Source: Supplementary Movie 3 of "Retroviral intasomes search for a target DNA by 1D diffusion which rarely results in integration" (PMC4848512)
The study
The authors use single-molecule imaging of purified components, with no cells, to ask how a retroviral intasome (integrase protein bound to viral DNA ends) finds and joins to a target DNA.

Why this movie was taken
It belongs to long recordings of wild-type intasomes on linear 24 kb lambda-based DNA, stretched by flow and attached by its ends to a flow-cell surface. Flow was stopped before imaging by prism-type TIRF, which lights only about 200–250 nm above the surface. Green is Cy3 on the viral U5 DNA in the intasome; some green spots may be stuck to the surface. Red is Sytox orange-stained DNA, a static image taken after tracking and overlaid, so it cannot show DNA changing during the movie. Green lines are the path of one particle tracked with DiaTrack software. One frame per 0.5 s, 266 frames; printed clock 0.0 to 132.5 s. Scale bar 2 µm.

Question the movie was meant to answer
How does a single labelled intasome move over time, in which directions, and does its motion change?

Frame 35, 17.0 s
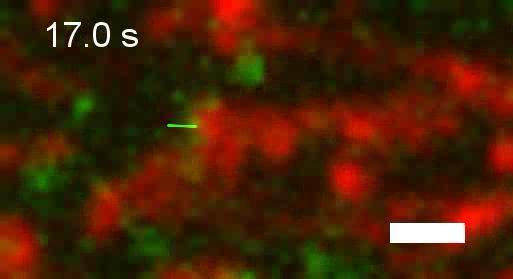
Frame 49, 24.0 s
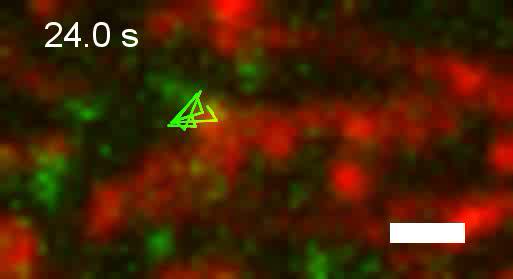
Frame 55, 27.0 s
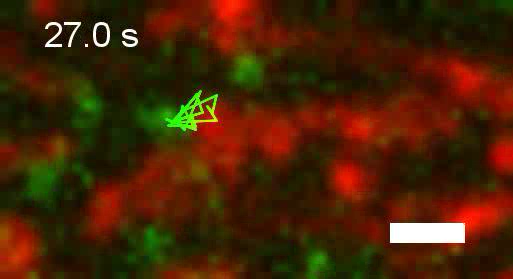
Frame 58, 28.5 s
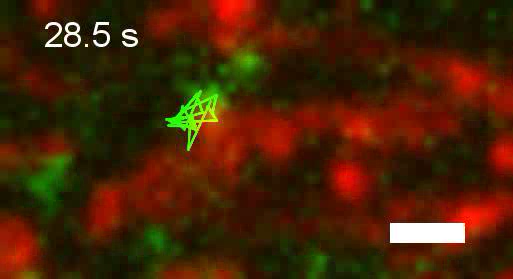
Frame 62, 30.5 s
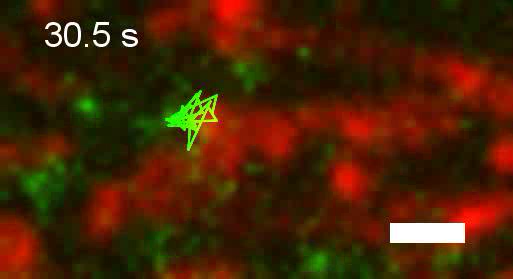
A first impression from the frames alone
The swing looks too large for 24 kb DNA held at both ends; it fits a one-ended or broken tether better. Seen: the drawn path becomes a nearly round core with limits near 2 by 2.6 µm. The notes give about 0.4 µm scatter per direction, from the part where positions could be read. Established: 24 kb is about 8.2 µm long, and DNA has a persistence length near 50 nm. Inference: a Gaussian chain held at both ends, even fully slack, should let its midpoint scatter only about 0.26 µm per axis. If the roughly 6.5 µm horizontal stained stretch is one doubly held molecule, transverse scatter should be nearer 0.1 µm. The free end of a one-ended tether can reach about 0.5 µm, so 0.4 µm suggests an intasome roughly 60% of the way out, or farther if exposure averaging shrinks the motion. The path would then report polymer fluctuation rather than a search along DNA, and should not be turned into a sliding coefficient. A longer joined DNA, added sliding or tracking error could also enlarge it.

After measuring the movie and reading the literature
Wide wobble suggests a broken tether, already reported
In one movie a labelled viral particle swings about seven times more widely than one on DNA pinned at both ends; the paper already reads this as broken DNA held at one end, but conflicting length scales and unknown exposure mean the size of the swing alone does not prove it.

What could not be tested comes first. Flow was not restarted, the DNA was not imaged live, and raw coordinates, calibration and exposure time are unavailable. The break and the number of anchored ends are therefore inferred, from one particle in one movie.

An intasome that joins both viral ends to a target cuts it. On DNA pinned at both ends, the label should then ride on a piece pinned at one end and swing widely. The first reader inferred this from the swing, without being told it is the authors' claim.

The swing is seen. A spot appears at frame 32. In frames 34-59, before the drawn line hides it, it scatters by 0.34 x 0.36 µm, while 4 of 4 stationary spots scatter by 0.05-0.09 µm. Planted spots show that later frames are unreliable, so this rests on 26 frames. Displacement does not grow steadily with time: the particle is trapped. In the half-site movie, one particle on DNA described as doubly held scatters by 0.04 x 0.05 µm in 117 of 117 frames, with a fit that recovers planted scatter. That sevenfold contrast survives when expressed in spot widths, without the scale bars.

At bar scale, 0.34 µm exceeds the 0.27 µm limit for slack 24 kb DNA held at both ends. A one-ended tether is the best reading, about 60%. The paper says so in its text, Fig. 5 and this movie's legend, so the finding is not new.

Several measurements go against a simple version. Averaging over 0.5 s should shrink a 24 kb free end to 0.18-0.31 µm for relaxation times of 0.03-0.1 s. A long tail should lift the label out of the light, yet the particle gives 1.5-2.8 times its neighbours' light, which also leaves room for a cluster. 'About 60% of the way out' is unsupported.

The scale is doubtful. Fig. 5d traces the same path at a third to about half of the movie's scale, and three isolated DNAs in Movie 1 measure 14.5-19 µm where 24 kb is 8.2 µm. Fig. 5a and the y trace in 5c instead support the bar. At half scale, 0.17-0.18 µm is below the both-ends slack limit unless blur is counted, so size alone would no longer exclude intact DNA. Fig. 5c's early x plateau is also absent from the movie.

The paper's sliding tracks show little y-motion, so this trapped track does not by itself undermine its sliding coefficient.

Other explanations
1. DNA still held at both ends, but slack or longer than 24 kb (joined): about 20%. For: allowed at half scale with short exposure; a longer DNA also raises the limit. Against: bar scale, 0.5 s blur, and the quiet half-site particle.
2. A cluster of intasomes, or a short non-target tether: about 12%. For: 1.5-2.8 times the light of 4 of 4 neighbours, still seen at the end, and PFV intasomes aggregate. Against: two Cy3 per intasome could explain up to 2x; no cluster is seen.
3. Tracking error or linking of unrelated spots as the main cause: about 6%. For: fits fail in 33 of 233 frames and the line hides the rest late on. Against: frames 34-59 follow a visible, newly arrived spot, and all 26 have fits above amplitude 50.
4. Sliding along DNA: about 2%. No growth of displacement; equal x and y.

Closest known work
Nearest, opened: PMC4848512 (the source), which draws the same conclusion from the same particle. Left as new: only the checks on sway, blur and brightness, and the scale and trace mismatches. Opened in relevant passages: PMC13020977 (MMTV intasomes on 24 kb DNA held at both ends; no concerted integration in 322 searches; no one-ended sway); PMC12377632 (quantum dot on the free end of one-end-tethered lambda DNA in TIRF, mainly under flow; no intasome); PMC6333793 (PFV intasome aggregation). Abstract only: PMC6187709 (tethered particle motion: swing reports tether length).

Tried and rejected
Blue channel through the drawn line: only compression edges. Camera-pixel lattice as a scale: only compression periods. A swing growing with time (0.34 to 0.51-0.63 µm): rejected as mask bias. Depth-gated light as a cure for blur: simulated SD rose only from about 0.16 to 0.18 µm. Two-ended chain simulation did not print; analytic mode sums used instead. Movie 2 centroid replaced by a fit with planted controls. Searches for DNA recoil or two-ended sway found no closer case.

